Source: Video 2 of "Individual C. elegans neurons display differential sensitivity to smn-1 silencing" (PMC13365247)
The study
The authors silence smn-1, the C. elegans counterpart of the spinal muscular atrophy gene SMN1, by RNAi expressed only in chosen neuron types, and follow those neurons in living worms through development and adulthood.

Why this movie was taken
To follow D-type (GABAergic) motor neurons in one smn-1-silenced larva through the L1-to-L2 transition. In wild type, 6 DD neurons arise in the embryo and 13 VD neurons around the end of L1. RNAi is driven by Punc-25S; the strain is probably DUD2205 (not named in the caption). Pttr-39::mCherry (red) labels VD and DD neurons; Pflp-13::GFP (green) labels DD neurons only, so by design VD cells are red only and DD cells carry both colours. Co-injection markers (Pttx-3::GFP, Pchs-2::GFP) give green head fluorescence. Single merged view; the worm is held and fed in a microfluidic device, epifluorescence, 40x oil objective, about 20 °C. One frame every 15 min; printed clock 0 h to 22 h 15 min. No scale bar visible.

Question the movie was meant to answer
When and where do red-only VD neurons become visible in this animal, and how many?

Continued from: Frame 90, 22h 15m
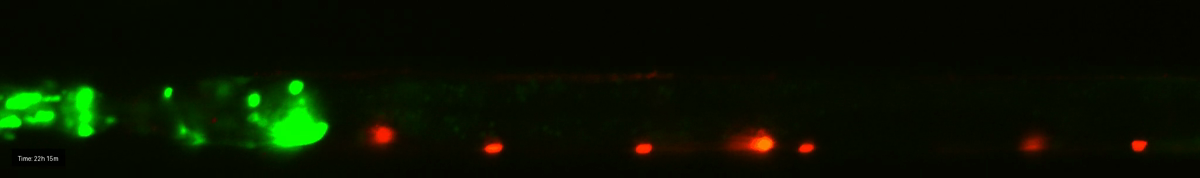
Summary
D-type motor neurons release GABA onto body-wall muscle, relaxing one side of the worm as the other contracts. DDs are embryonic; VDs are born in late L1, and in normal larvae they take over ventral inhibition as DD output shifts dorsally [PMC4980115, PMC8099431]. Here one midbody DD, carrying both reporters, is clear from 0h 00m. No VD is identifiable until a very faint mCherry-only candidate appears behind the head at 6h 30m. Posterior candidates follow by 7h 15m, eight somata are labelled along the cord by about 9h 30m, and all then brighten for hours, consistent with VDs differentiating and accumulating Pttr-39::mCherry. A ninth emerges at the front of the DD's process from about 10h 45m, as mCherry there rises without GFP. None is clearly added or lost after 12h 45m. Instead, the neurons extend ventral and dorsal neurites.

Quick, reversible spacing changes reflect muscle contraction and sliding, but the larva also grows. The distance from head to tail fluorescence is about a quarter longer at 12 to 15 h than in the first 5 h, and from 12h 45m to 22h 15m the cord from the first VD to the second beyond the midbody gap lengthens by about 30%.

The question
Largely answered for this animal. At 0h 00m and 5h 45m there is no identifiable VD. The first candidate appears at 6h 30m, ventrally behind the head, and is clear by 7h 15m, with fainter ones posteriorly. Eight somata are labelled at 10h 15m: two ahead of the DD, one just behind it and five beyond a gap. The 12h 45m frame shows nine, the added one lying at the front of the DD's process. At 19h 00m and 22h 15m, six remain in view because posterior cells have left the field.

Eight of the nine are probable VDs. The second from the head began as a weak GFP spot and keeps more GFP than the others, so it could be a DD or a VD overlapping one.

Onset is reporter visibility, not birth, and dim VDs could be missed. Without a control, a shortfall from 13 or a delay cannot be assigned to smn-1.

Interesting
1. *Weak DDs beside new VDs.* Only one DD is clear, but a GFP-only spot sits just ahead of the first VD and another just behind the one beyond the gap. Both were present before the VDs and stay until focus drifts near 21 h. They are probably DDs with little reporter, so a missing second colour does not mean a lost neuron; the caption of a companion movie also reports a DD with GFP alone. Test: image control and knockdown larvae in z-stacks with an independent GABAergic marker.

2. *A persistent gap behind the midbody.* No soma appears there even as the stretch widens by about 35% from 12h 45m to 22h 15m, although a neurite enters it from behind. A VD may be missing, unlabelled or displaced. The gap is reliable; a missing cell is a guess. Test: follow P-cell lineages with a nuclear marker and compare several control animals.

3. *Ventral DD process fades as dorsal neurites strengthen.* From about 12 h the DD's ventral process loses its beads and about two-thirds of its mCherry, while a dorsal line grows severalfold brighter and beaded. This coincides with the age of DD rewiring, but normal rewiring leaves overall DD shape unchanged [PMC8099431], and focus or reporter redistribution could explain it. Test: mark presynaptic sites in DDs.

4. *Uneven cord extension.* Most intervals widen from 12h 45m to 22h 15m, yet the DD and the VD just behind it end about a tenth closer. Local growth differences or slight soma movement could explain this, although posture and tilt limit confidence to low or moderate. Test: immobilise larvae at each stage and measure somata against hypodermal nuclei.

